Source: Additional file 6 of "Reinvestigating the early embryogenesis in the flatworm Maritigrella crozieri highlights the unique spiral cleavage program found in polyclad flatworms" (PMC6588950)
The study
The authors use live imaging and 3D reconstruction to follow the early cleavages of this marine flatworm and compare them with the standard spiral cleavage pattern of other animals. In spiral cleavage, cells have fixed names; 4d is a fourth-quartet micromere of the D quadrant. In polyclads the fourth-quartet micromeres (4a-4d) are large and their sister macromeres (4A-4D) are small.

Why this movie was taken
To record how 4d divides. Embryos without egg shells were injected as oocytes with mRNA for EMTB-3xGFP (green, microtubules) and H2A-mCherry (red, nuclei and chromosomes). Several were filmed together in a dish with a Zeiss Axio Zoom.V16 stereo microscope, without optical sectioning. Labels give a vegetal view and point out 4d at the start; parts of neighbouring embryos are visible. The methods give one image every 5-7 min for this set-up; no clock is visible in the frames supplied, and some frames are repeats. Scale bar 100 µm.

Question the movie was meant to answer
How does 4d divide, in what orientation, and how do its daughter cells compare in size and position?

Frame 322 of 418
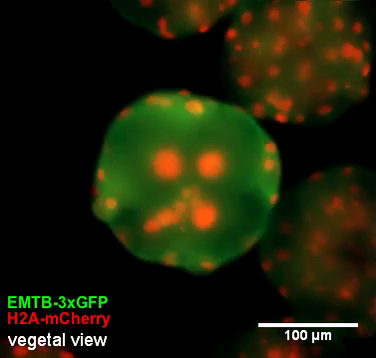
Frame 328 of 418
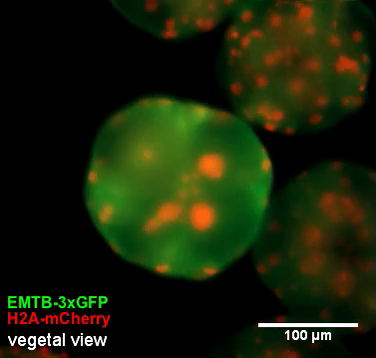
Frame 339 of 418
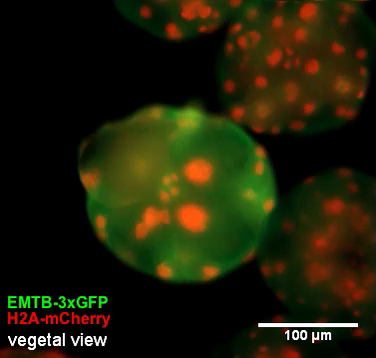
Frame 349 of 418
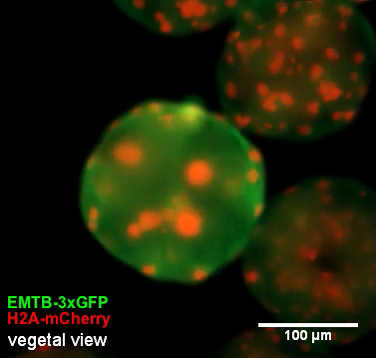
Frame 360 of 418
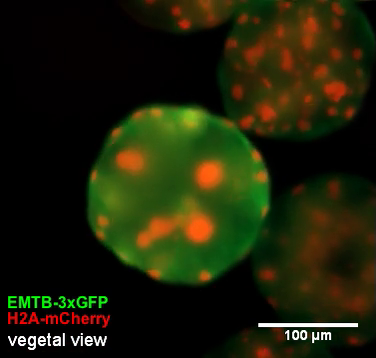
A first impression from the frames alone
4d's spindle seems to form in the plane of view and then turn to an end-on, animal-vegetal position before the cell blebs. Seen: while the chromatin is a compact spot, EMTB-3xGFP makes an oblique band about 40 µm long (frame notes). One end brightens, then within about one image the signal becomes a round glow over the chromatin (334 to 339). One nucleus later returns with no sister beside it (346-349). Inference: a late spindle rotation sets the unusual animal-vegetal axis, so the axis need not be fixed when the spindle assembles. In 4d¹ the spindle stays in the plane. The background does not mention rotation, and a late turn would suggest a polarity or cortical cue special to 4d.

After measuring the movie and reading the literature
A flatworm cell's division spindle seems to turn
In the one flatworm embryo that could be examined, the microtubule bundle in a key founder cell first looks like a flat band and then, within one or two images, like a spot seen end-on, just before the cell makes its unusual top-to-bottom division.

The test that would settle this, following both spindle poles in depth, cannot be run: the movie has no optical sections, and neither other movie opened has a microtubule marker. Everything below is 1 of 1 division in one embryo.

In polyclad flatworms 4d divides along the animal-vegetal axis, whereas most spiralians split it at once into left and right. The first reader thought the spindle begins flat in the image and then turns end-on. 

The change of shape is there. While the chromatin is compact, microtubule signal forms an oblique band, aspect ratio 2-3 in frames 329-333 at a steady angle. In 334 it shortens and one end brightens; in 335-338 it is a round spot on the chromatin, blob ratio 1.05-1.15. Subtracting a later frame leaves the same fall through 337. The chromatin is a bar in 333 and a disc in 336, as expected of a plate seen edge-on and then face-on, but other frames do not follow this cleanly. Blebbing follows and one nucleus returns.

Does the spindle or the embryo turn? The embryo rolls at the same moment: the 4a-c nuclei shift about 8 px against the outline by 336, return by 339, and their spacing shrinks by a tenth. That could be 10 to 25 degrees and would help an oblique spindle look end-on. But the band already shortens from 333 to 334, when the nuclei move 0.5-1 px. At 339, with the roll reversed, the measures disagree (1.13 to 1.42), though none gives back the old band at its old length. Focus barely changes. A tilt within the embryo remains the best reading; its size and cause are untested. 4d1 gives no usable contrast, its microtubules being too faint.

The early band lies within about 22 degrees of the later 4d11-4d12 axis when both are referred to the 4b-4c line. This permits, but does not show, that 4d first takes the usual spiralian orientation and then leaves it. A long cell axis would do the same.

The paper reports the final axis and blebbing, not a turn, and Figs 6 and 7 do not show one; Fig. 7n suggests an oblique final axis. The nearest paper opened shows spindles turning during mitosis in ascidian embryos. What is left as new is a possible tilt in one polyclad 4d. The older descriptions by Surface and van den Biggelaar could not be read here, and may already mention it.

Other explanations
1. Whole-embryo roll shows an already oblique spindle: the roll is real. An 8 px shift gives roughly 10 degrees if the nuclei lie 40-60 µm off the roll axis (inference); the 4a-to-4c distance also shrinks 65.5 to 58.9 px and returns to 67.2, which would allow up to about 25 degrees. Against it as sole cause: the 333-334 step. About 0.25. 
2. The band is not a spindle but yolk-free cytoplasm or other microtubules, edged by dark yolk and bright overlying cells: contrast along it is low (10-15 grey levels) and the lobes are weak. Against: it survives subtraction of a post-mitotic frame. About 0.12. 
3. Focus change: red edge gradient 23.3 to 22.0 at 334-335 and the neighbour shifts by under 0.5 px at that step. About 0.03. 
4. Splice or repeated frames: same order in both showings; excluded as far as the file allows.

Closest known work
Nearest opened: PMC5319837 (passages read): ascidian embryos with MAP7::GFP and H2B::mRFP1; spindles turn during mitosis, some by about 90 degrees, to reach their metaphase axis, and unequal germ-line cleavages show spindle rotation. Same: rotation in a fixed-lineage embryo. Differs: another phylum, and mostly within the surface plane. Left as new: a possible tilt out of the plane in a polyclad 4d, 1 division. 
PMC6588950 (opened): same cell and movie; final axis, no rotation. PMC5725810 (opened, passages): spindle orientation in Platynereis spiral cleavage, no 4d turn in those passages. PMC5764573 and PMC3724503 (opened, keyword passages): 4d lineages of Platynereis and Crepidula, no spindle turn found. PMC4929743, PMC3379954 (opened, passages): flatworm embryos, none found. PMC8691831 (opened, no match for rotation words). Not opened, abstracts only: PMC8448345 (mouse oocyte spindle turns from parallel to perpendicular to the cortex), PMC11030239 (C. elegans EMS nuclear-centrosome rotation).

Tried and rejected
Splice/repeat and focus rejected as the cause; embryo roll kept as a contributor. Control that failed: the same green blob measure at the 4a-c nuclei is noisy (ratios 1.1-2.2) and the third nucleus's blob area jumps from 246 to 592 px at 335, as the 4A-D cells come to overlap it; it neither supports nor excludes a local effect. Contrast that failed: 4d1's microtubule signal is too faint to see a clear spindle, so the first reader's 'in 4d1 the spindle stays in the plane' is not shown (0 of 1 measurable); only its chromatin separates in the plane (381-386). The outline mask lost area in some frames, so its centroid was not used.

